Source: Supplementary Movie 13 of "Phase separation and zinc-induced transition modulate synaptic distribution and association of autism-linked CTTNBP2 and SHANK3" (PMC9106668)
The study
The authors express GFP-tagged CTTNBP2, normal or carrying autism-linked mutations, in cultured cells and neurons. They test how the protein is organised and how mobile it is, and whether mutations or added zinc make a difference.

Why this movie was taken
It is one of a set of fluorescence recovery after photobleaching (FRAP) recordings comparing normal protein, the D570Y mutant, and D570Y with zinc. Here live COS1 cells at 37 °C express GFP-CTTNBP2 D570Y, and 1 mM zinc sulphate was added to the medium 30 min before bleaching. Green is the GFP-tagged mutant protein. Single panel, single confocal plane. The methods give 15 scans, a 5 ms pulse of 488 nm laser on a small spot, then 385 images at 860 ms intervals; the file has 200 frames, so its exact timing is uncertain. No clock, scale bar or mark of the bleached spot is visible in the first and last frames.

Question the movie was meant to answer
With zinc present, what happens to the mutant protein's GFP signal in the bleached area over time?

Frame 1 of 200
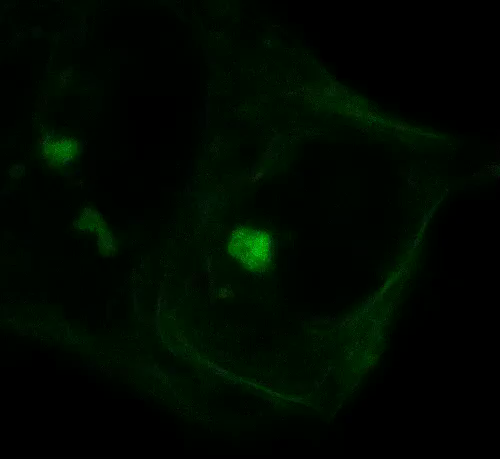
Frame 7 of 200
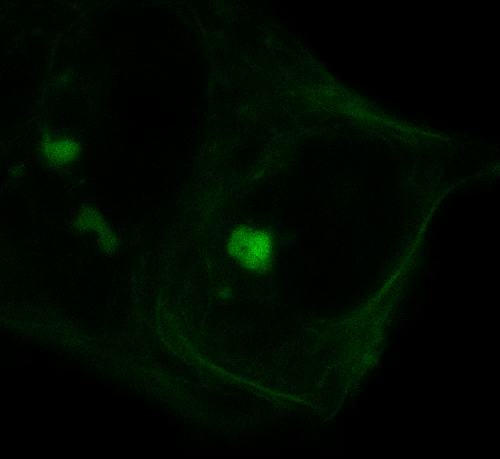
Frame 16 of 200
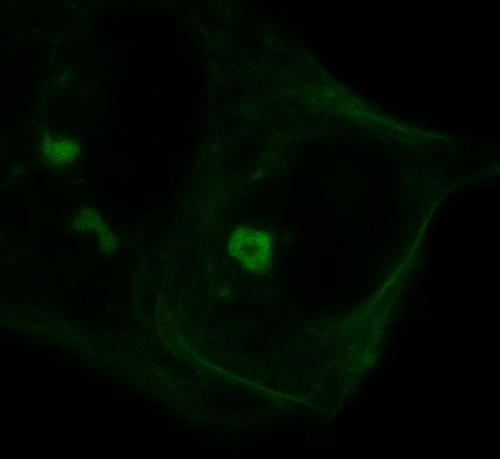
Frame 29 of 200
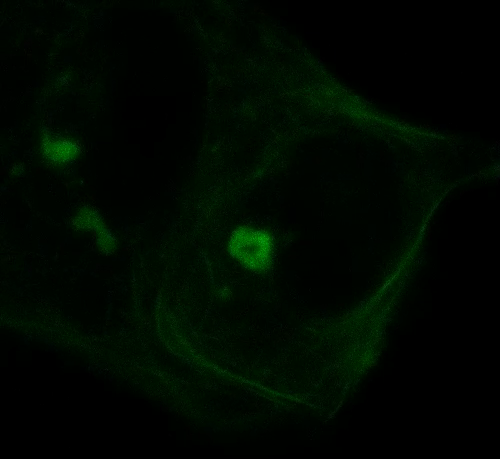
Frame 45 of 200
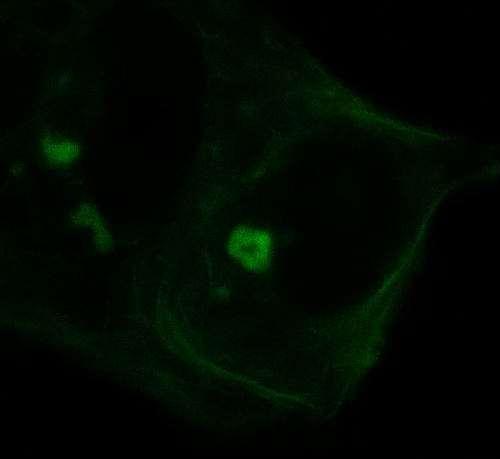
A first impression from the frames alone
The whole condensate brightens just after the bleach, and the ring does not pay for the core's early gain. Seen and noted: after the pulse the core rises from about 43% to 53% of its earlier brightness, mostly in the first few seconds. The ring rises too, from about 84% to 92%, and then both nearly stop. Mixing of ring protein into the core within this plane would dim the ring, so this gain needs another source. Inference: either a small loosely held GFP-D570Y pool enters from cytoplasm or from above and below, possibly through pores, or GFP returns from a reversible dark state. If it is the dark state, true exchange with zinc is even smaller than the roughly one quarter measured.

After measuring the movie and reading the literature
Early glow return may be GFP switching back
After a laser spot bleaches one zinc-treated protein clump, its core and its dimmed rim both regain about 8% of their starting brightness within about 7 seconds; this may be mostly GFP leaving a temporary dark state rather than protein moving, but no fixed-cell control exists, so the cause is untested.

CTTNBP2 forms condensates that zinc is reported to stiffen. In this movie a brief laser pulse hits the middle of one zinc-treated D570Y condensate. The first reader saw the rim brighten together with the core. In this one condensate that is correct. The core stands at 0.49 of its earlier brightness just after the pulse and the rim at 0.84; by frames 24-29 they are at 0.57 and 0.92, unchanged by drift correction. The in-plane total rises by 0.078 with a time constant near 3.6 s; sham windows never exceed 0.013. Two unbleached bodies do not brighten.

The rim is not unbleached: it lost 11-17%. So it too is recovering, and 'the ring does not pay' is less paradoxical than it sounds. All radii gain from the first interval, so ring-to-core transfer is not the early source.

What supplies the gain is untested: there is no fixed-cell, z-stack or alternative-tag control. I lean, at about 0.52, to reversible GFP switching. GFP on nearly immobile histone H2B shows false recoveries of 6.5-16%, larger for weaker bleaching (PMC4169462). Here the rim recovers a larger share of its loss than the core in 5 of 5 FRAP movies, clearly in 3. In WT with zinc, protein in the same connected body that lost only 3% gained nothing, and the core gained less than the rim.

Several measurements go against this or do not help. A flat gain, as in the main movie, is also what a small, well-mixed mobile pool would give. The weak core gain occurs in 1 of 5 movies, and M120I with zinc and D570Y without zinc gain more at the core. In the two no-zinc movies rim recovery leads at the edge, as entry from cytosol predicts. The no-zinc D570Y movie fails its control: an unbleached body brightens by 0.054. Independence from zinc therefore rests on one cell and is not claimed. Exchange keeps 0.38.

The paper plots the core's fast step (Fig. 3b) and fits it as mobility with a single exponential. I found no mention of the rim or of switching in what I read. If switching dominates, part of the 15-20% apparently mobile fraction under zinc is photophysics; the conclusion that zinc immobilises the protein would stand. Late in the movie the core creeps up while the rim slips, possibly slow mixing, but fading confounds it. This is a sound observation with a probably ordinary cause; the same pulse on fixed cells would decide it.

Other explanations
Small mobile GFP-D570Y pool exchanging with cytosol or with protein above and below the plane: 0.38 as main cause. For: flat gain across the main condensate; nearby cytosol dips to 0.94 and returns to about 0.97; edge-leading recovery in Movies 11 and 12; larger core gain in Movie 16. Against: in-plane loss averages 24%, so a premixed pool would have to be about a third of the protein to return 7.8%, awkward beside the paper's >80% immobile (inference); Movie 9's no-loss zone and weak core. One plane cannot exclude out-of-plane supply.
In-plane transfer from ring to core: 0.03 for the early gain; all radii rise from the first interval. It may feed the late core creep, but fading confounds this.
Focus, laser, detector or uneven-frame jump: 0.04 in this movie (two unbleached bodies flat or falling); it is a live concern in Movie 12.
Compression or display scaling: 0.03; the drop is rendered in one frame, no keyframe jump, and the published curves show the fast core step.

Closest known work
PMC4169462 (opened) is the nearest: same - GFP on an almost immobile protein shows a false seconds-scale recovery of 6.5-16%, larger for weaker bleaching; different - histone H2B in nuclei, tested against TMR-HaloTag. What is left as new is only the use of a condensate's dimmed rim as a low-dose zone, and the possible bearing on CTTNBP2's mobile fraction.
PMC3318116 (Mueller 2012; not openable): known only as cited in PMC4169462, 60-fold overestimate of H2B-GFP's fast component.
PMC9758202 (opened), MOCHA-FRAP: same - bleached and unbleached parts of one condensate read together, a dip in the unbleached part meaning internal mixing; different - the passages returned describe a dip, not a rise.
PMC8580480 (not opened; listing only): spatial theory of condensate FRAP.
PMC9106668 (source, opened).

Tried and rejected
Ring-to-core mixing as the early source: rejected, all radii gain at once. Focus/laser jump in the main movie: rejected with two unbleached bodies. Drift: sub-pixel; correction leaves values unchanged. Keyframe artefact: none. Dose bins drawn from frames overlapping the measured loss could be selection-biased, so they were replaced by radius bins; the outward rise in ratio survives. My earlier claim of similar gain with and without zinc is withdrawn as unsupported: the no-zinc D570Y movie fails its unbleached-body control. Movie 9's whole-body total in a check is diluted by a merged mask, and 313 saturated pixels are present in that movie. Time constants do not separate photophysics from exchange, as M120I is more mobile and sampled faster.

